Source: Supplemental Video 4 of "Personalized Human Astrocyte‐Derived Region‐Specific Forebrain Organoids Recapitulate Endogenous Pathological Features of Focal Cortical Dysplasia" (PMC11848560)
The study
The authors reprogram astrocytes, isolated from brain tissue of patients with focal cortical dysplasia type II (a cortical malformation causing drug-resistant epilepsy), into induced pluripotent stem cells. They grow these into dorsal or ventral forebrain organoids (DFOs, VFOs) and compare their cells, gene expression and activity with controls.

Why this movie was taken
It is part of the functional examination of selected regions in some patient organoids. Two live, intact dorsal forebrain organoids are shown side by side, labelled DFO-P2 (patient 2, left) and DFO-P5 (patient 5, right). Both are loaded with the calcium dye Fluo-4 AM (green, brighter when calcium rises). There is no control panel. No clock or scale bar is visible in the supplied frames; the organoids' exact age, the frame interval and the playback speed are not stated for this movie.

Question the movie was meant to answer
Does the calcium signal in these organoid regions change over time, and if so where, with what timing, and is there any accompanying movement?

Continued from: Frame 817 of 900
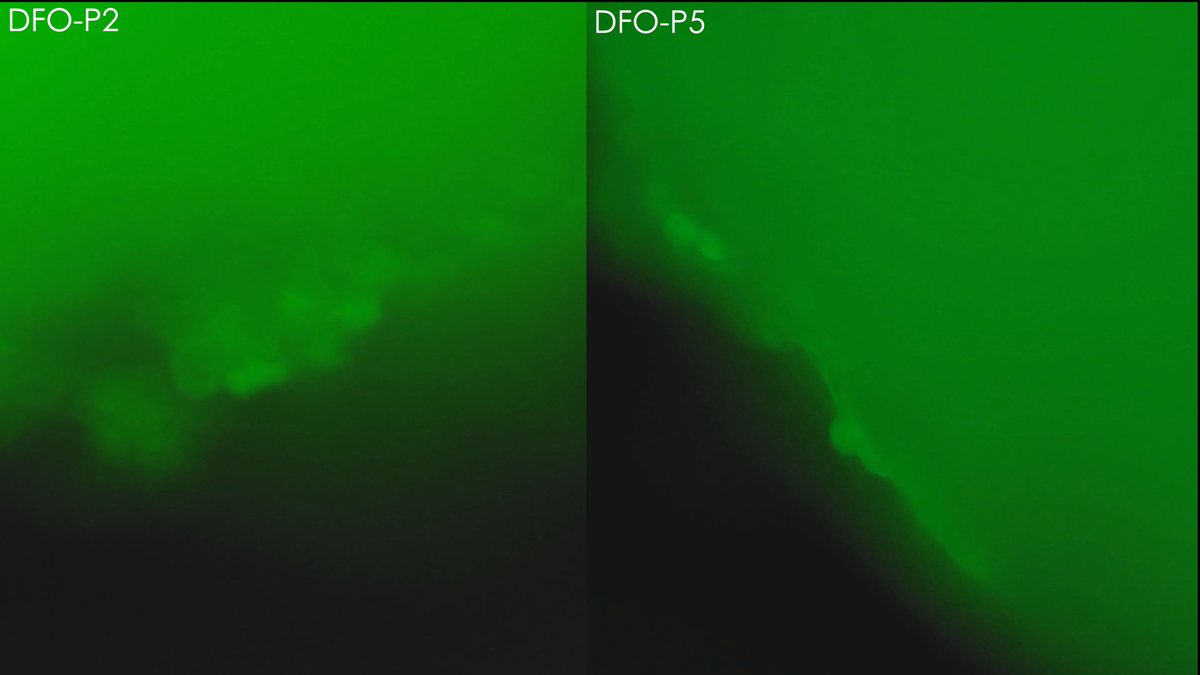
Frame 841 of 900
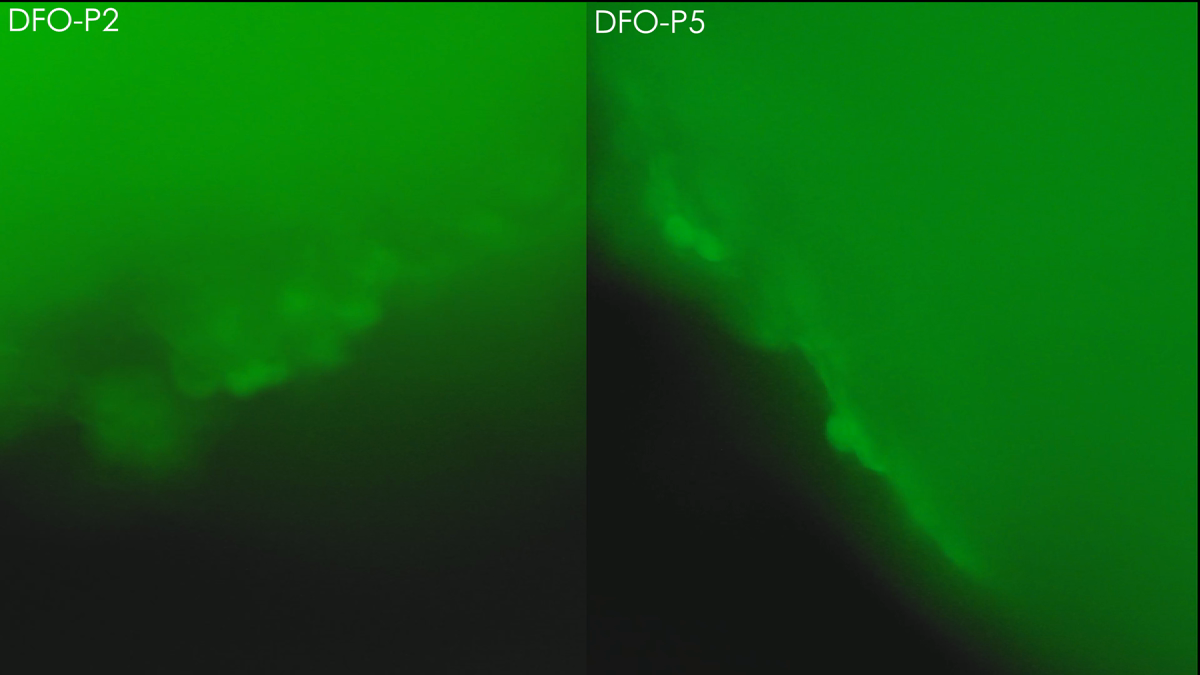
The P5 rim fires its whole coupled population again, with a now fairly steady slow rhythm: this event begins near frame 839, about 59 frames after the last, following gaps of 54, 56, 58 and 54. The rim rests through 837, then by 841 the paired bodies, the tissue beside them, the patch inside the rim, the single body and the margin beyond it are all bright. Recruiting this whole stretch within about a frame again favours fast electrical coupling over slow store release passed between cells.

The single body and the margin beyond it shift toward the paired bodies, as in every event, so shortening of the rim goes with the calcium rise, though the source of force is unknown.

The P2 cluster bursts from 818, 48 frames after 770, peaks at 821–823 and is near baseline by 833. Its lobes slide toward the far end, furthest at 823, and return by 833; the blurred neighbour stays flat and is dragged slightly. A short gap once more follows a long one, so P2's rests have alternated for several bursts: 52, 77, 46, 86, 60, 74 and now 48 frames.

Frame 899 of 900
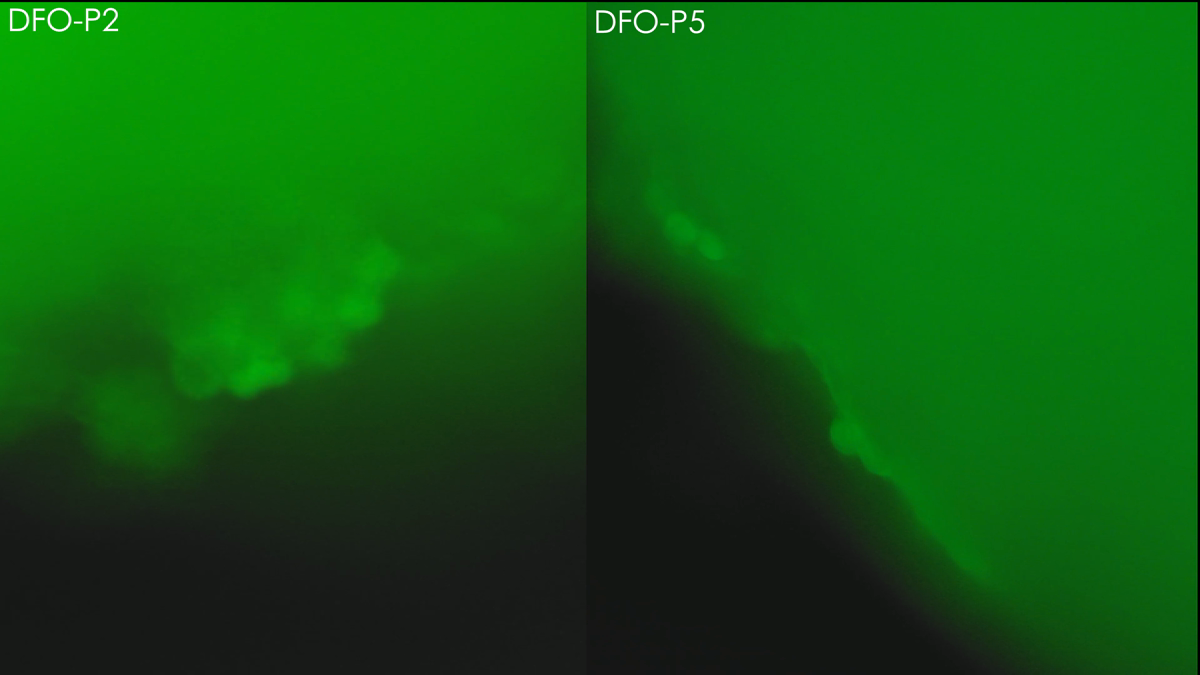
The P2 cluster ends the recording in another shared burst, about 79 frames after 818, so a long gap again follows a short one. Its lobes rest through frame 897, then brighten together by 899, including the far-end lobe, and are already starting to shift; the blurred neighbour stays flat. The same bounded group is therefore still excitable after many equal bursts, which argues against dye loss or cell damage ending its activity. Near 879 the cluster and the neighbour are pulled inward together without a burst, so the separate mechanical rhythm also persists.

The P5 rim clears most of its calcium by 853 and rests through 899. That is 60 frames after the last event began, just beyond its recent spacing of 54–59, and the movie ends too soon to test the rhythm further. The single body returns within a few frames of 841 and stays in place, again fitting relaxation.

Both regions thus show recurrent, all-or-none calcium transients with small contractions in step. Without electrical recordings, blockers or cell markers, neither neuronal bursting nor epileptic activity can be concluded, and contractile cells must be considered.

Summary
Both organoids keep a bounded group of cells at their margin that repeatedly raises cytosolic calcium together, contracts slightly, then clears the calcium, probably through pumps and exchangers. Fluo-4 reports each rise as brightening. The interiors give a diffuse glow that fades by a few percent, with only faint pulses that are probably scattered light from the margin.

The P2 lobed cluster fires 15 near-identical bursts, starting near frames 36, 79, 122, 174, 218, 295, 374, 426, 503, 549, 636, 696, 770, 818 and 898, each nearly cleared within about 15 frames. Its lobes slide toward the far end by about a tenth of a lobe's width and return. The blurred neighbour stays flat and is only dragged. A compact spot adds slow signals near 247 and after 549 and 696, and the end lobe often brightens weakly alone.

The P5 rim fires 24 times, always along its whole length and at nearly the same size. Its spacing drifts from 27 to 36 frames by 558, then steps to 54–59 (events at 612, 668, 726, 780 and 839). The single body moves toward the paired bodies every time.

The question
Largely answered, in frames only. Calcium changes over time in the P2 cluster (rest at 423, burst at 427; rest at 695, burst at 697) and along the P5 rim (rest at 724, event at 727). Each organoid keeps its own schedule.

Movement accompanies every transient. In P2 the displacement peaks 2–4 frames after calcium; in P5 the single body returns before calcium clears. Brightening alone would not lag in this way or drag P2's silent neighbour. A dye-free brightfield movie of this study also shows rhythmic movement of lobed margins in DFO-P2 and DFO-P5, though perhaps not of these same fields. Between about 277 and 301 the P2 picture jumps to its opening brightness, a fault that does not affect burst times. Cell type, mechanism, patient specificity and epileptic relevance remain unanswered without markers, electrical recordings and controls.

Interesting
1. P2's gaps are 43, 43, 52, 43, 78 and 79 frames, then alternate: 52, 77, 46, 86, 60, 74, 48 and 79. Neighbouring short and long gaps add up to about 130, as if a pacemaker near 43 frames failed at every third beat. Confidence is moderate for the pattern and low for the mechanism. Electrical pacing, or recording the pacemaker's voltage, would test it.

2. P5's slow drift ends in a step to about twice its original spacing, while the size of the response never changes. This points to the trigger, or its conduction into the rim, rather than to depleted calcium stores, which should shrink some events. Confidence is high for the step and low for the cause. Pacing the rim at 27 frames after the step would show whether it can still follow.

3. P2 also has a second, mechanical rhythm: near 237, 351, 399, 451, 600, 651, 765 and 879 the cluster and its neighbour are pulled inward together without a burst, about every 50–60 frames when pulls that overlap bursts are counted. Another contracting patch out of view is a guess; a wider field would test it.

4. All-or-none calcium with contraction suggests contractile, off-target cells more than neurons. In stem-cell-derived heart muscle, contraction likewise follows the calcium rise and ends before its tail [PMC5754453]; unguided brain organoids can contain unintended mesenchymal cells [PMC12488937]; and one cerebral-organoid study saw synchronized neuronal bursts only after dissociation, not in intact organoids [PMC6739638]. This is still a guess. Blebbistatin (movement should stop while calcium persists), tetrodotoxin, glutamate and gap-junction blockers, and staining the imaged region for neuronal and muscle markers would separate the options.

